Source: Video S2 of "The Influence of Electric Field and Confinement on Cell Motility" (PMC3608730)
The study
The authors built a small microfluidic chip with built-in silver chloride electrodes and used it to film NIH 3T3 mouse fibroblasts with or without a dc electric field, either on an open surface (2D) or inside narrow channels, and to analyse cell paths and cell shape.

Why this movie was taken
It is the 2D (unconfined) case with a 5.5 V/cm field; a companion movie shows unconfined cells with no field. Unconfined cells are in a channel 1000 µm wide and 80 µm high, coated with fibronectin. Imaging is phase contrast with a 10X objective, with no fluorescent marker, in a live-cell chamber at 37°C. Single panel. Printed labels put the cathode (-) on the left and the anode (+) on the right; the arrow between them points left, the direction of the field. The methods give one image every 5 min for 3 h, which fits the 37 frames; no clock is printed. The paper does not say exactly when the field was switched on relative to the first frame. Scale bar 100 µm.

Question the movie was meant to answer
Does a 5.5 V/cm field affect the shape, orientation or movement of unconfined fibroblasts, and if so, how and when?

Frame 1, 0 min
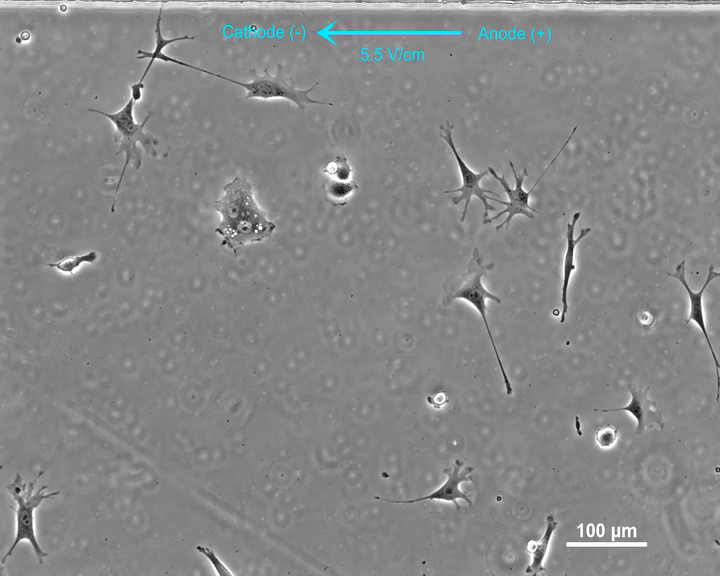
Sparse NIH 3T3 fibroblasts are crawling on fibronectin, mostly free of neighbours. Such cells normally grip the matrix through integrins, push out actin-driven protrusions and use myosin to retract their rear, choosing and changing direction on their own. The experiment asks whether a steady field can bias that polarity. At 5.5 V/cm, a cell spanning 50 µm along the field has roughly 27 mV across it. In other work, fields of this order redistribute charged membrane proteins and bias signalling to actin, and many fibroblasts migrate toward the cathode or turn their long axis across the field.

The cells are already spread and polarized, but share no front direction. Some have a broad, ruffled front and a long, thin tail: the lower-central cell trails its tail toward the cathode, so its front probably faces the anode. Others are spindle-shaped or many-armed. Several long axes already lie steeply across the field; without a pre-field frame, this could be chance or an early response. The large flat cell shows two nuclei and bright vacuoles, so it is binucleate or two cells in close contact. The compact pair beside it may be recent daughters, while isolated bright, round cells are weakly attached, dividing or dying. Movement cannot be judged yet.

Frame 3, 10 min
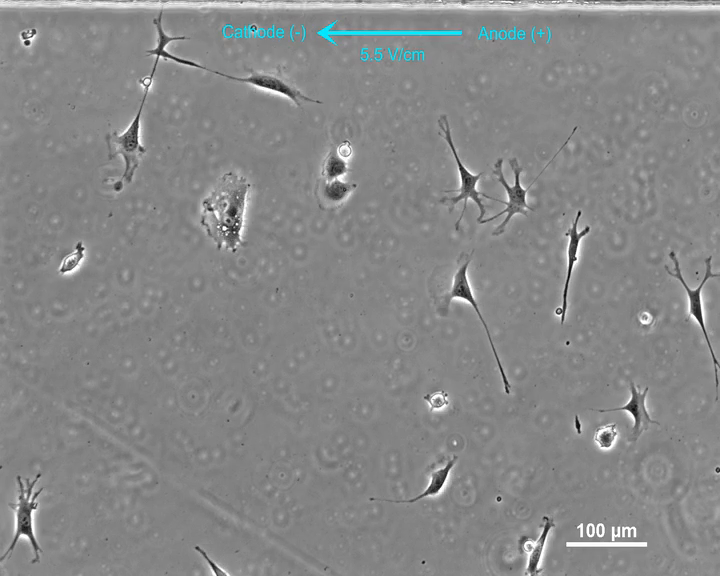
Several separate fibroblasts are repolarizing and already moving toward the cathode, largely by withdrawing anode-side protrusions. The large flat cell shows this best: its anode-side corner pulls in by about 30 µm to a smooth, straight edge, its cathode edge ruffles and advances roughly half as far, and its two nuclei shift about 12 and 17 µm. The long-tailed central cell loses its anode-side spike, keeps a cathode-side lamella, and its nucleus moves about 15 µm. The lower-central cell loses its anode-facing front and its body shifts about 10 µm, though its old tail still points cathodally; the compact pair spreads a thin lamella cathodally.

This speed suits remodelling of existing actin and adhesions, not new gene expression. Probably Rac-driven actin assembly is favoured on the cathode side and Rho–myosin contraction on the anode side. In other work, 3T3 cells at 3 V/cm enlarge their cathode side within about 4 min (PMC11980103). In the no-field companion, tracked cells shift only about 2 µm at most in its first 10 min, so the field is the likely cue, although flow isn't excluded. The response is uneven: the branched neighbours and thin spindle barely change, while the small cathode-side cell retracts a cathode-pointing tip and turns across the field.

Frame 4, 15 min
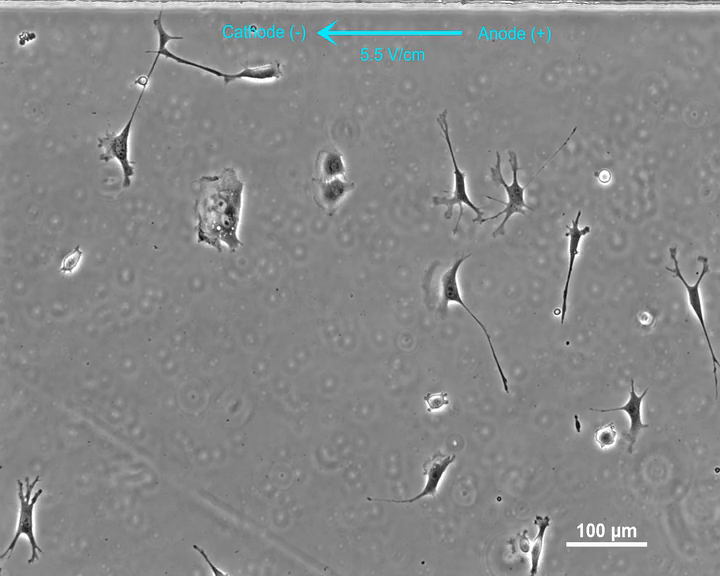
More fibroblasts now build their front facing the cathode, and those that responded first keep moving. The large flat cell advances its cathode edge while its smooth anode edge follows, each by about 5–10 µm. The long-tailed central cell extends a broad, thin lamella cathodally and its body follows by about 13 µm, but its tail tip stays anchored, so adhesion release lags behind protrusion. The compact pair also spreads and shifts cathodally. One branched neighbour, quiet before, now widens its thin cathode-side processes into a lamella and its body shifts about 8–10 µm, suggesting that cells respond after different delays.

The upper spindle cell pulls in its anode-pointing end by about 50 µm while its cathode-side process stays extended. Retraction that fast is probably adhesion failure followed by elastic and myosin-driven recoil, rather than steady crawling. The forked cell near the thin spindle, on the side away from the wall, draws in the last of its anode-side lamella, leaving a smooth anode edge, and starts a foot across the field.

The thin spindle and the cell nearest the anode hardly change. The lower-central cell still trails its old tail toward the cathode, though it ruffles opposite that tail's base, so existing polarity probably slows reorientation.

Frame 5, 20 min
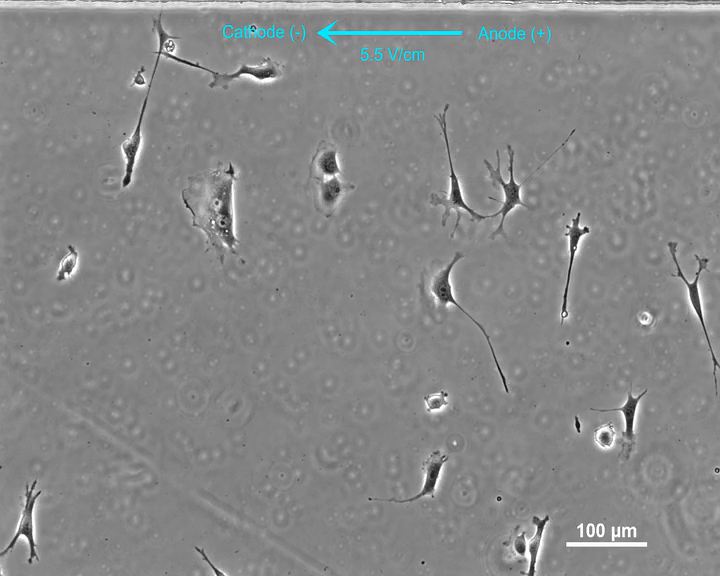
Cathode-directed polarity is now a full crawling state in the large flat cell, while other fibroblasts still switch unevenly. Its cathode edge spreads about 13 µm into a thin, convex lamella, its straight anode edge follows by about 8 µm, and its nuclei by only about 4–5 µm. The result is a half-moon lying across the field, probably with branched actin pushing the front and a contractile actomyosin band pulling the rear. Over this interval the edges lead and the nuclei trail.

The long-tailed central cell and the upper cell of the compact pair shift 5–10 µm cathodally, the former still tethered by its tail. The upper spindle opens a lamella along its cathode-side process but keeps ruffling at the anode end, so two fronts still compete.

The spindle nearest the cathode withdraws its cathode-side ruffles, leaving a smooth body steeply across the field: the bias doesn't preserve every favourable protrusion. A small round body that has sat beside this spindle's long process since the start now flattens onto the matrix, so it can adhere on its own.

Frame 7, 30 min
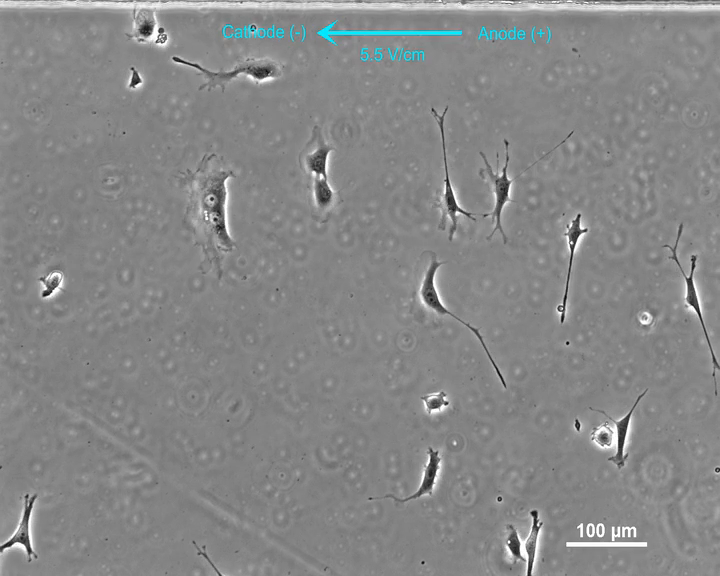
Cathodal polarity spreads to more fibroblasts as whole cell bodies now catch up with their fronts. In the large flat cell the front hardly advances, while the nuclei move about 7 µm and the concave rear about 10 µm, and its lamella lengthens at both ends. It thus narrows along the field and elongates across it, probably through rear contraction and protrusion at the flanks. The compact pair, the long-tailed central cell and the anode-side branched cell shift 10–15 µm cathodally, though the central cell's tail tip still holds. The other branched cell narrows its cathode-side lamella, and the process joining the two comes apart.

The largest displacement is not electrotaxis: the long spindle near the wall loses its far attachment, recoils about 150 µm across the field within 5 min into a rounded cell, then respreads beside the wall. Stored tension probably drove it. The upper spindle loses contact with it and pulls its cathode-side tip back about 15 µm, still ruffling anodally.

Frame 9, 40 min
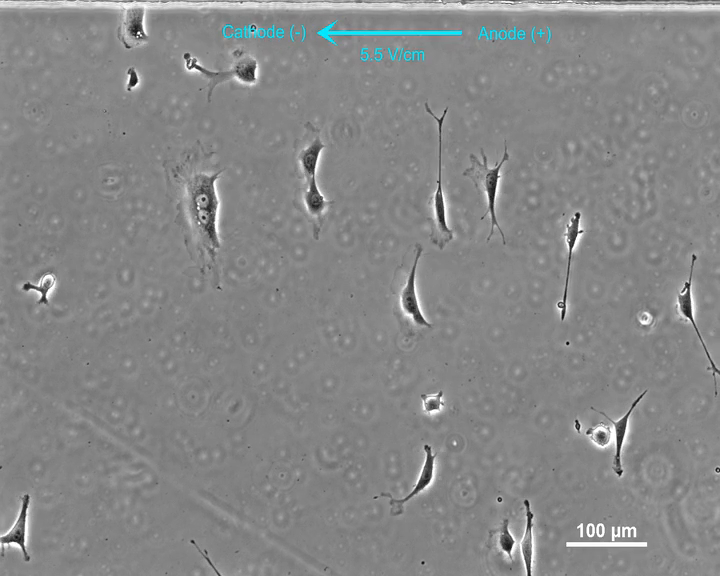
Fibroblasts are now clearing attached tails and rival protrusions as they move cathodally. The long-tailed central cell drops its roughly 120 µm tail by 35 min, pulls it in to a stub, and its body travels about 25 µm cathodally as it becomes a crescent across the field. The tail can have held it back only modestly: the nucleus moved about 23 µm in the ten minutes to 20 min and 16 µm in the next ten, with the tail still attached. Both branched neighbours lose anode-side processes and shift about 12 µm, one widening a cathode-side lamella, and the upper spindle's ruffling anode end collapses into a smooth rear, mostly settling its competition between fronts.

The large flat cell resumes protrusion, its front advancing about 20 µm, mainly along its wallward flank, and its nuclei and rear about 10 µm. The compact pair shifts about 10 µm, the link between its cells thinning.

The lower-central cell opens a small lamella along its cathode-pointing tail, so a former rear can apparently become a front. The thin spindle hardly moves, and the cell nearest the anode withdraws a branch on its cathode side while shifting slightly cathodally, so selection isn't perfect.

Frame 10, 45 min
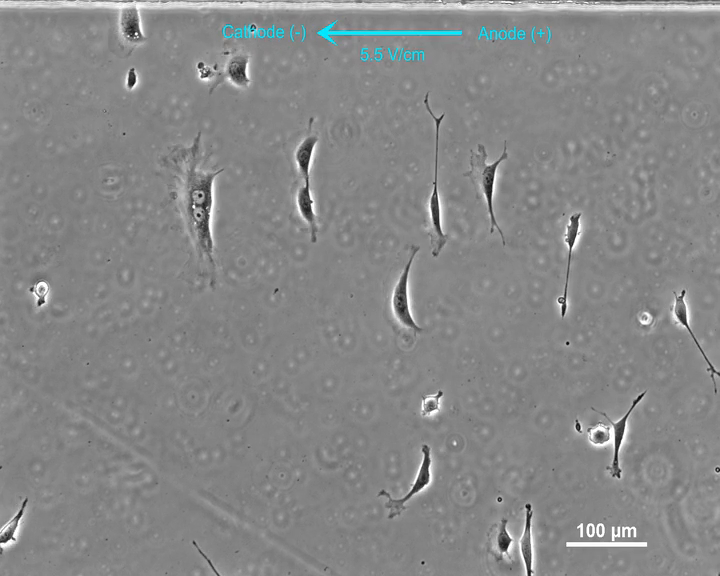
Cathodal crawling now continues in a shape suited to it, with cells lying across the field as crescents, convex side leading. The central cell, free of its tail, travels about 11 µm in 5 min and becomes a smooth bow. The compact pair shifts about 8–12 µm; its lower cell absorbs an anode-side spike and both cells become crescents, still joined by a thin bridge. The large flat cell advances about 5–7 µm and extends its flank lamella. Probably actin assembles along the whole cathode-facing edge while actomyosin tension straightens the rear. The weakly attached round cells barely move, which argues against flow simply pushing cells along.

Not every cathode-pointing process serves as a front. The upper spindle withdraws nearly all of its long process while its body shifts about 10 µm cathodally; a separate granular cluster, which lay by the wall cell and has since come to the process tip, is apparently drawn in with it. The small cathode-side cell loses its forked, cathode-pointing protrusion and rounds up. The cell nearest the anode pulls in its wallward process by about 45 µm, but its anchored anode-side tail remains. The thin spindle still hardly responds.

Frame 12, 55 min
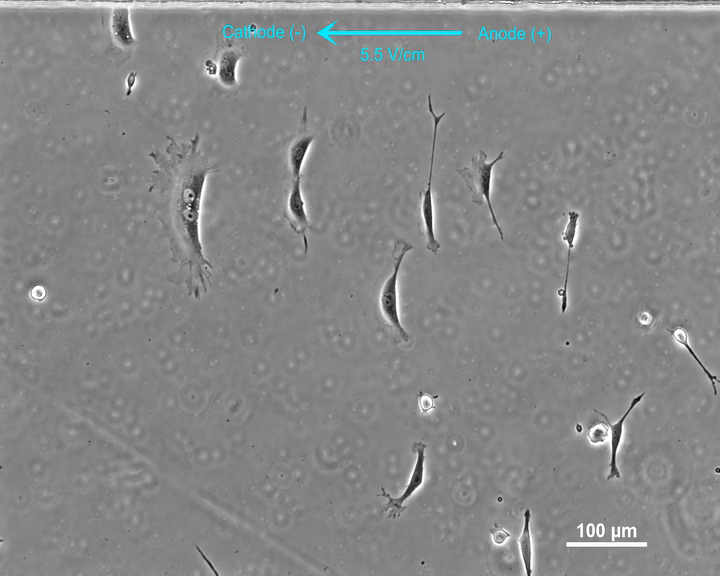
Cathodal crawling has settled into a steady gait, with front, nuclei and rear moving together. The large flat cell's nuclei and smooth concave rear both advance about 12 µm, so the nuclei no longer trail. Its flanks splay into ragged, ribbed lamellae, probably spreading adhesions across the field. The central crescent moves about 14 µm and the pair 7–10 µm, its cells still joined. The upper spindle, now compact and smooth-backed, follows by about 12 µm, with the granular cluster it drew in now lying just ahead of its front. The respread wall cell also moves about 11 µm, so its earlier recoil did not prevent it from polarizing cathodally. A large forked cell at the cathode-side edge of the view crawls out of it by 50 min.

Adhesion still limits the rest. One branched neighbour shifts about 10 µm while its forked wallward tip stays pinned. The cell nearest the anode rounds up and recoils about 40 µm toward its anchored tail, and the small cell beside the lower spindle also rounds. Both look more like lost adhesion than electrotaxis, though mitotic rounding isn't excluded. The thin spindle and forked cell barely move.

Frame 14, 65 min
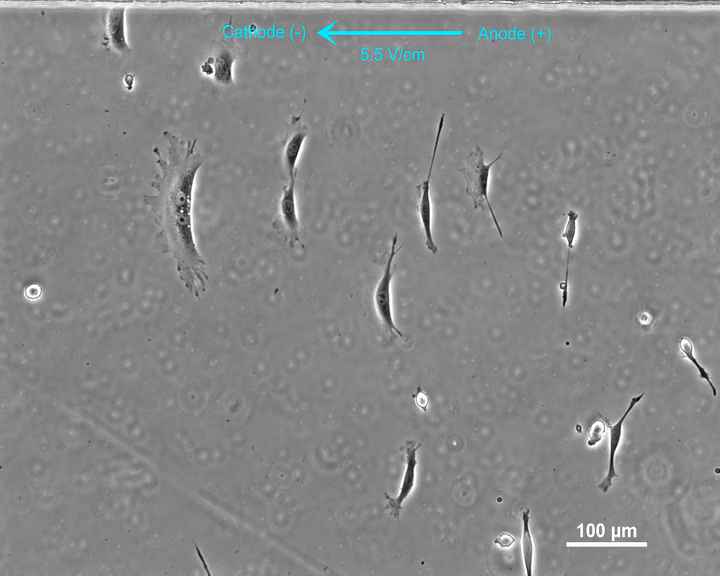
Cathodal crawling persists, but its pace now depends on how each fibroblast renews and releases adhesions at its ends. The large flat cell's nuclei and rear advance about 11 µm, barely slower than before, and it pulls in its anode-side rear corner, leaving a cleaner arc. The central crescent slows to about 8 µm, roughly half its previous pace, while the pair's lower cell moves about 10 µm, with the pair still joined. Its upper cell opens a flank lamella by 60 min but loses most of it by 65, so protrusions remain provisional even in committed cells.

The branched neighbour finally sheds its forked tip, and its tail shortens by about 25 µm. The lower-central cell moves about 10 µm cathodally while trimming its cathode-side foot, turning more steeply across the field. The forked cell extends its far end cathodally with its wallward end still pinned.

The cell nearest the anode is drawn further toward its tail. The small cathode-side cell, now round, drifts about 6 µm cathodally, but another round cell stays put, so uniform flow remains an unlikely explanation.

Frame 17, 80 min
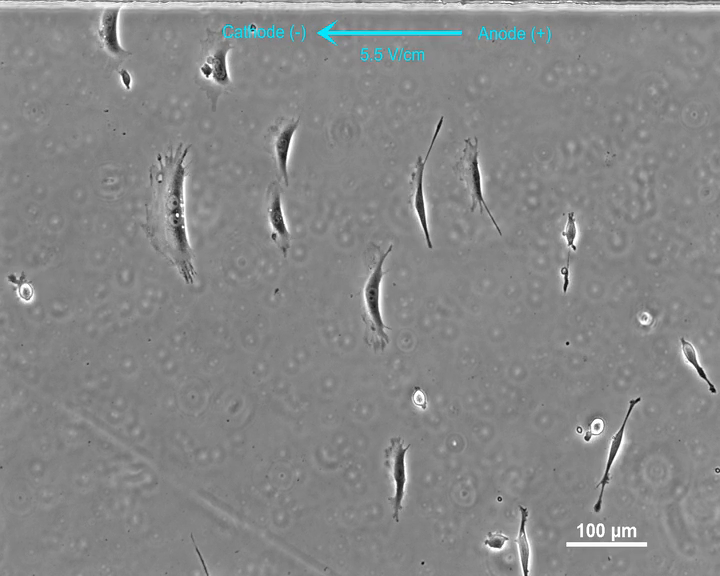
Cathodal crawling continues, and the compact pair now separates into two independently polarized fibroblasts. Their bridge thins by 70 min and is gone by 75; each cell moves about 13 µm cathodally over the interval and keeps thin cathode-side lamella, so the shared direction didn't depend on the link. Traction from both cells probably broke it.

The large flat cell slows by nearly half: its nuclei and rear advance only about 9 µm in 15 min, its front stalls, and its ribbed flanks shorten by about 15 µm each, so rear contraction now outpaces protrusion. The central crescent, also slow, covers about 13 µm. The lower-central cell withdraws its cathode-side foot and opens a lamella along its cathode-facing flank, so its old axis gives way to one nearly perpendicular to the field.

The rounded cell beside the lower spindle flattens and ruffles cathodally without dividing, favouring transient adhesion loss. The round cathode-side cell forms a blebby protrusion toward the cathode, so its movement may be active rather than passive.

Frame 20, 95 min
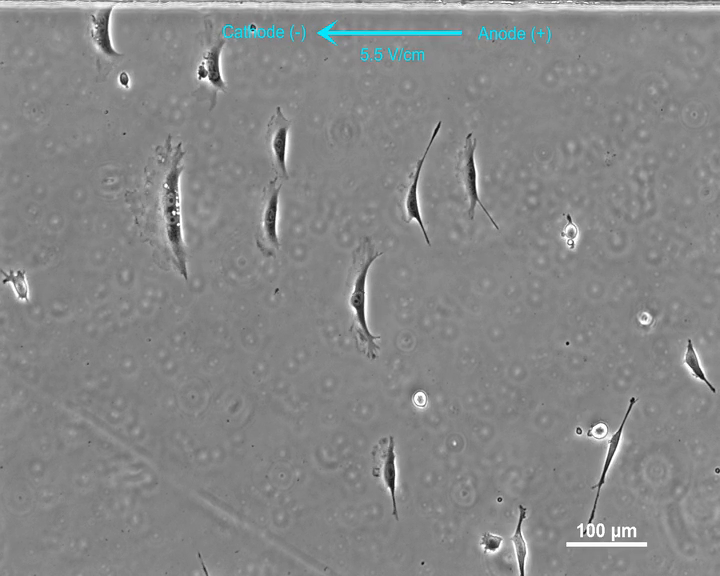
Cathodal crawling persists, but protrusion and body movement are again out of step in the most polarized fibroblasts. The large flat cell restarts its stalled front, spreading a ragged lamella 20–25 µm cathodally while its rear follows by only about 6 µm, so it alternates between protruding and contracting rather than gliding steadily. The central crescent does the reverse: its nucleus and rear move about 18 µm, bringing the nucleus to the leading edge while lamellae persist at both flanks, probably as anchors for the rear's contractile arc.

The separated pair slows to 5–8 µm, and its facing tips come close enough that renewed contact is possible. The lower-central cell advances about 11 µm with its far tail pinned.

The cathode-side cell that had rounded spreads several protrusions as it moves about 8 µm, strengthening the case for active movement. By contrast, the thin spindle, which never moved cathodally to any extent, draws in its long process by 85 min and rounds up, blebbing. The forked cell, now a spindle itself, lengthens by roughly 25 µm, mainly across the field.

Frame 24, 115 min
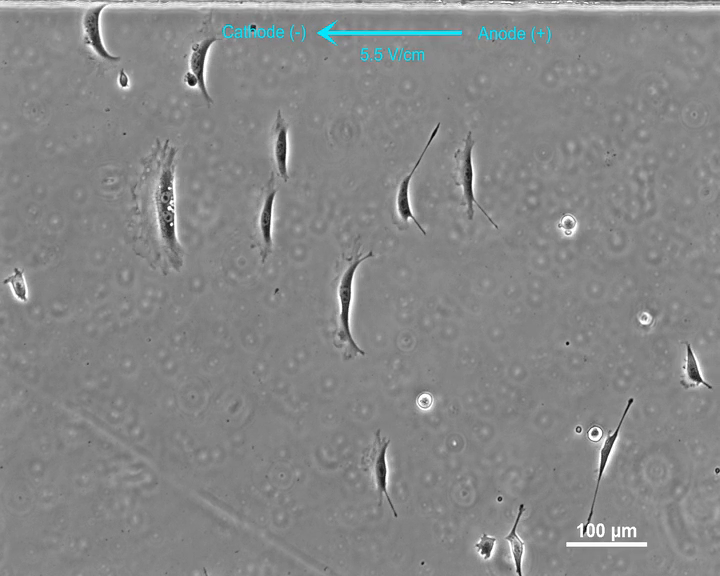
Cathodal polarity holds while travel stays slow in the cells that had been fastest: they keep their orientation while covering less ground. The central crescent moves about 16 µm in 20 min, roughly a third of its pace after tail release, a loss that has built up since about 55 min. The large flat cell's nuclei and rear move only about 7 µm, its front stalls, and one pointed flank becomes a ribbed fan. Of the separated pair, the lower cell gains about 5 µm while the upper loses its broad lamella and stops. Direction and speed are thus separable; adhesion turnover may now be limiting, though declining cell health isn't excluded.

The slowing isn't universal, and new crescents still form. The wall cell and upper spindle advance 10–15 µm, the latter as a smooth bow with the granular cluster at its front now condensed to a compact ball. One branched neighbour moves about 11 µm, stretching its pinned tail into a thread. The cell nearest the anode opens a cathode-side lamella, suggesting its earlier recoil only delayed polarization.

Two unattached-looking round cells drift about 6 µm in opposite directions, further evidence against uniform flow.

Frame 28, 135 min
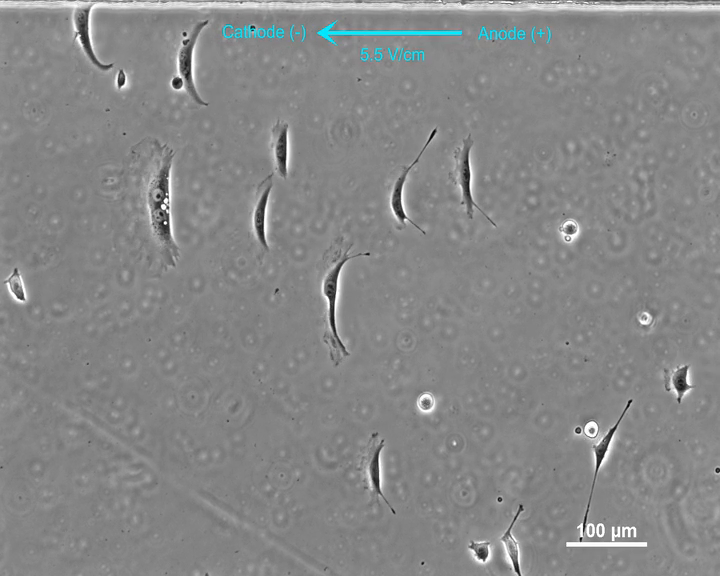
The fibroblasts keep crawling cathodally without slowing further, which weakens the idea of declining health; old adhesions still tether several of them. The central crescent's nucleus moves steadily, about 17 µm in 20 min, but its wallward tip stays put, drawn into a thin anode-pointing tail as a new fan opens ahead of it. The upper spindle advances about 13–15 µm and lengthens across the field, carrying the compact ball along at its front.

The cell nearest the anode drops its tail and wallward process by 125 min, rounds partly up, then ruffles toward the cathode, its body about 16 µm farther that way.

Even the slow forked cell, now a long spindle, bulges cathodally by several µm between two anchored ends, so it was probably held back rather than insensitive. The thin spindle, in contrast, stays round and shows no directed protrusion. The large flat cell's nuclei gain about 7–9 µm on a nearly stalled front. The pair's upper cell barely moves, while the lower advances about 8 µm.

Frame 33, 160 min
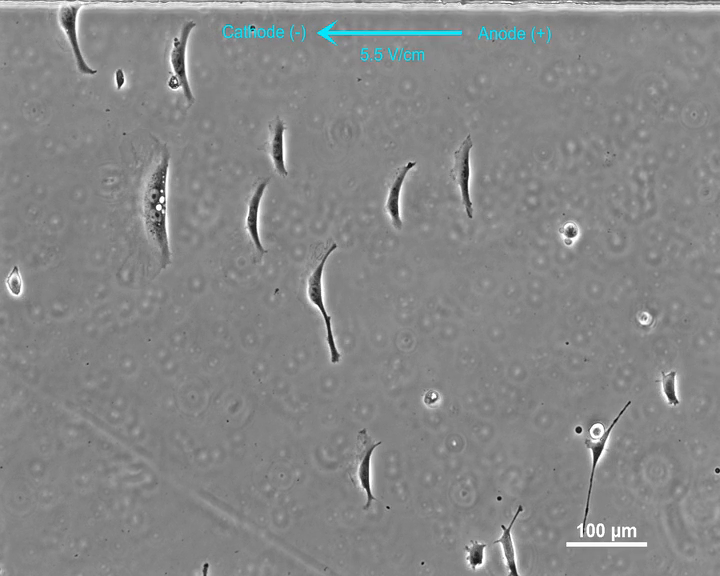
Several fibroblasts now free themselves of anchored tails, yet their bodies gain no burst of cathodal speed. The central crescent's wallward tip lets go between 140 and 145 min and recoils about 27 µm, but its nucleus keeps a steady pace, about 20 µm in 25 min. Both branched neighbours lose their anode-pointing tails, one also dropping its wallward process by 155 min, while their bodies gain only about 5 µm or less. Anchored tails alone therefore aren't setting the pace; weak forward protrusion or traction probably limits these cells too.

The central crescent also loses its flank fan farthest from the wall, turning that end into a narrow stalk. The lower-central cell advances about 11 µm, its anode-pointing tail thinning to a barely visible thread that ends in a bead; the bead creeps after the cell, so it is probably still attached. The wall cell and upper spindle gain about 15 µm; the ball at the spindle's front turns granular, so it may be a dying cell or debris riding along. The cell nearest the anode becomes a compact crescent, so late polarization remains possible. One round cell abruptly turns granular, probably dying.

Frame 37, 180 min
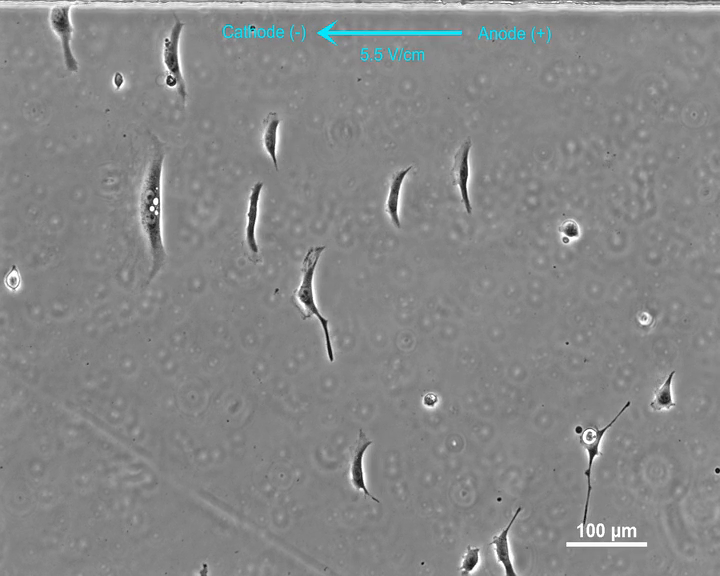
By the end of the recording, cathodal polarity persists while individual fronts still form and collapse. The pair's upper cell, stalled before, opens a fan at its wallward flank by 170 min, narrows its other end into a tail and moves about 8–10 µm cathodally. Its former partner sheds its lamella, straightens into a rod and barely moves. The central crescent's nucleus gains about 12 µm while its stalk tip stays nearly pinned, and a new lamella opens cathodally beside the nucleus, so the field probably biases where fronts form rather than preserving one.

The wall cell and upper spindle advance about 10–15 µm and the large flat cell about 5 µm; the branched neighbours hardly move. The lower-central cell trails a thin tail anodally, the reverse of its initial polarity.

Over 3 h, nearly all spread cells came to lie across the field, facing the cathode; by the end every elongated cell measured was within 20° of perpendicular. Reshaping and body movement began together, within the first 10 min in several cells, and continued unevenly. In the no-field companion, long axes stay scattered and 13 tracked cells averaged about 17 µm net in mixed directions, which supports the field as the cause.

